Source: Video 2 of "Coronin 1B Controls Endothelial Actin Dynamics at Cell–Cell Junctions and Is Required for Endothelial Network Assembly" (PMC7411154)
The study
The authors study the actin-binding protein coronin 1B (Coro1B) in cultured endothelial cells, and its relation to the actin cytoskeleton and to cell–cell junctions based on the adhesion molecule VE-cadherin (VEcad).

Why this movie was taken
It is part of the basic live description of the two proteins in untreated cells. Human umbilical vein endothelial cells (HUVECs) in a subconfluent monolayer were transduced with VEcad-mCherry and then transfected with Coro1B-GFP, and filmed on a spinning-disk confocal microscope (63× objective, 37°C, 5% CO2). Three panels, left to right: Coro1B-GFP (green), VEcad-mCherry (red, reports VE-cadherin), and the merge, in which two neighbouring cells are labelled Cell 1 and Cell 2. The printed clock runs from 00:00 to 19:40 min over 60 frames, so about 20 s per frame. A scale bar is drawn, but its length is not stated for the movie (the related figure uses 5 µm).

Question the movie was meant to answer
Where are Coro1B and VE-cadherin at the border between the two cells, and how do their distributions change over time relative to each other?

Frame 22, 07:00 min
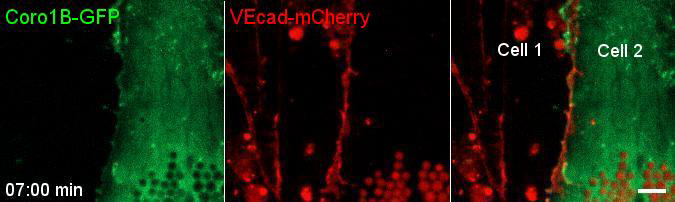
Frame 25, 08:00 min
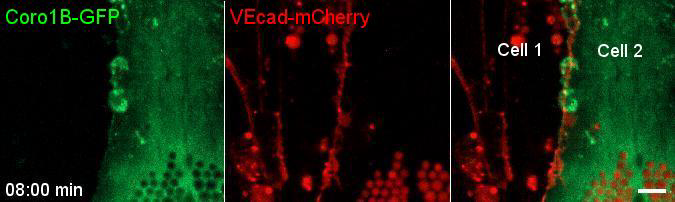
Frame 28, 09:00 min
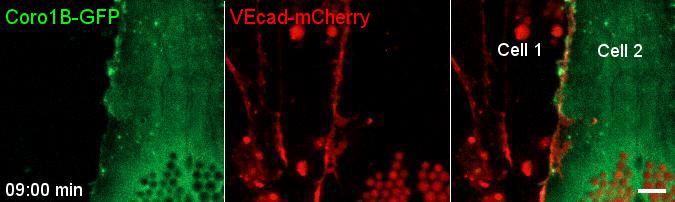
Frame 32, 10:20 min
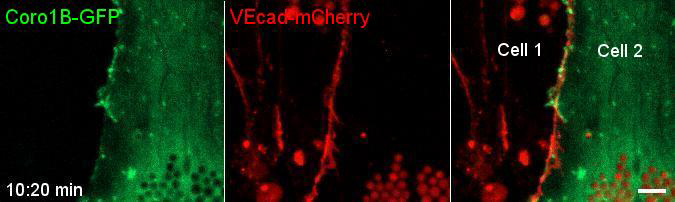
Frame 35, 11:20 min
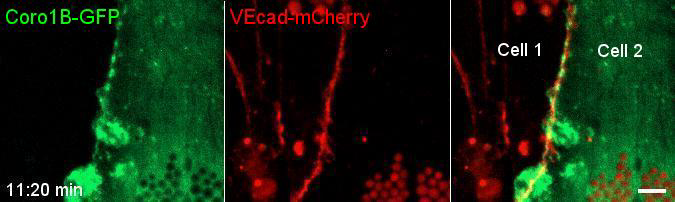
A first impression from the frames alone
The lower end of Cell 1's far-side VE-cadherin line withdraws before the Coro1B burst and before the Cell 2 junction end retreats. Seen: this line reaches the bottom of the view at 05:20-06:00, where it has a bright kinked foot. Its lower end then moves up through 08:40 and 10:00, and by 11:40-12:40 it is a short rod with apparently free ends. A large VE-cadherin body near Cell 1's narrow end also moves steadily away from that end from about 07:40. The notes date the withdrawal of the Cell 2 junction end from about 12:20. Inference: Cell 1 may have started releasing and retracting its narrow end minutes earlier, so the large Coro1B lobe at 11:20-12:20 could be Cell 2's response to lost tension or freed space instead of the cause of the border shift.

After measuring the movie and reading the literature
A neighbouring cell's tip retracts before coronin burst
In this one movie the narrow tip of a blood-vessel cell starts pulling back about three and a half minutes before its neighbour throws its largest coronin-rich flap over the same corner, but the shared border and other coronin flaps were already active by then, so the movie cannot say which causes which.

What cannot be tested comes first: there is no label for Cell 1's membrane, no tension readout and no view below the frame, and only one withdrawal was filmed. The one available test of a strict trigger went against it.

Cell 1 is a dark wedge between two VE-cadherin lines: the border with Coro1B-expressing Cell 2 and a fainter far-side line. The first reader saw the far-side line pull up before Cell 2's big Coro1B lobe and suggested that Cell 1 let go first.

The withdrawal is real. The line's lower end climbs from about y 194 to 164 between frames 23 and 28, about 6 µm/min, then at under half that speed. A VE-cadherin body beside it changes speed at the same frames (bootstrap 22-24 and 28-30). Cell 2's granules drift 2.8 px the other way, and the line brightens over the withdrawal frames, so drift and defocus fail. The largest lobe begins at frame 33, about 210 s after fast withdrawal began.

Four measurements weaken the causal story. Cell 2's edge had turned towards Cell 1 at frames 15-16, together with a smaller lower-border Coro1B episode at 14-16. Of six lower-border episodes, three precede the fast withdrawal, one follows it and two accompany the later slow retreat. Coro1B on the upper border rises at frames 23-24, within a frame of the withdrawal. And the claim that Cell 2's junction end retreats later is a framing effect: that end is below the view until about frame 38, while features on that border slide up at frames 25-28. The rod's flat upper end sits on a compression-block line for several frames.

So the large lobe did not start the border movement inside the view, though the fastest shift, from x 88 to 50 low on the border, coincides with it. It is about 2.5 times the next earlier episode. My reading, in this one event, is tail retraction by Cell 1 accompanied by spreading of Cell 2; which leads, and whether either causes the other, is untested. Video 1 cannot decide.

The paper reports that JAIL accompany junction movement and shows what appears to be this field at 0 and 20 min in Supplementary Figure 2; the passages read do not discuss the far-side line or the order. Its Rho-kinase result fits a relaxation response. Retraction followed by lamellipodia filling the space is published for HUVEC (PMC4320108), and JAIL after shape change or gaps is the standing model (PMC7815704). This is a useful correction to reading the lobe as driver, and a single case of a known behaviour.

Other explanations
1) Cell 2 leads (its advance or small JAIL detach Cell 1's tail). For: the edge turns left at f15.5-16 with a lower-border Coro1B episode at f14-16, 6-8 frames before the fast withdrawal. Against: the largest lobe itself is later; Cell 1 line marks may already move up at f9-16. About 30%.
2) Independent events: constitutive JAIL cycling that happened to be large near a migrating cell's rear. For: 6 lower-border episodes, 3 before the withdrawal, and recurrent ones elsewhere. Against: the post-withdrawal lobe is the largest, about 2.5 times the next earlier one. About 35%.
3) Off-view cause (another cell or a gap below the frame driving both). Cannot be tested; the lobe enters from the bottom edge. About 15%.
4) Stage drift or focus: under 5%; granules drift the other way and the line brightens.
5) The line end is a fold or overlap edge, or VE-cadherin loss, instead of membrane retraction: about 10%; the parallel body motion argues against it. 4 and 5 are about what is seen and are not exclusive with 1-3.

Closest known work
Nearest: PMC4320108 (opened at passages): in GFP-actin HUVEC after thrombin, sudden recoil of cortical fibres goes with cell retraction, and "shortly after, lamellipodia filled the space". Same: retraction, then lamellipodia into vacated space. Differs: thrombin, an open gap, no coronin. Left as new: only the Coro1B label, the untreated setting and the kept junction, in one event.
PMC7815704 (opened at passages): review; local VE-cadherin decrease by gap or shape change triggers JAIL that close gaps, citing micro-wound work (Martinelli 2013, not opened). Same mechanism class.
PMC5738342 (opened at passages): large JAIL at the poles of elongated HUVEC and relaxation-dependent actin dynamics. Differs: no neighbour-retraction timing in the passages read.
PMC8110786 (opened at passages): rear contraction of leader cells pulls follower fronts through asymmetric junctions. Differs: PACSIN2, not Coro1B.
PMC6119192 (abstract opening only): junction-based lamellipodia in the direction of cell movement in vivo.

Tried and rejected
Automatic tracking of the tuft and of the Cell 2 junction end: unstable before about f38 because the end is out of view. Line trace before f17 and after f43: unreliable. First free trace jumped to left-neighbour bodies at f25-29; replaced by a restricted corridor. The timestamp overlaps the lower-left GFP panel, so Coro1B was measured in the merge panel. The fixed lower box under-counts early episodes because the border lay partly outside it and exaggerates the lobe's excess; the edge-following count corrects this but includes some bright Cell 2 cytoplasm. Band onset at y160-180 was too noisy (baseline SD 9.5). Edge break at y140 has a wide interval (10-17). Whole-panel registration rejected as drift measure; granules used.

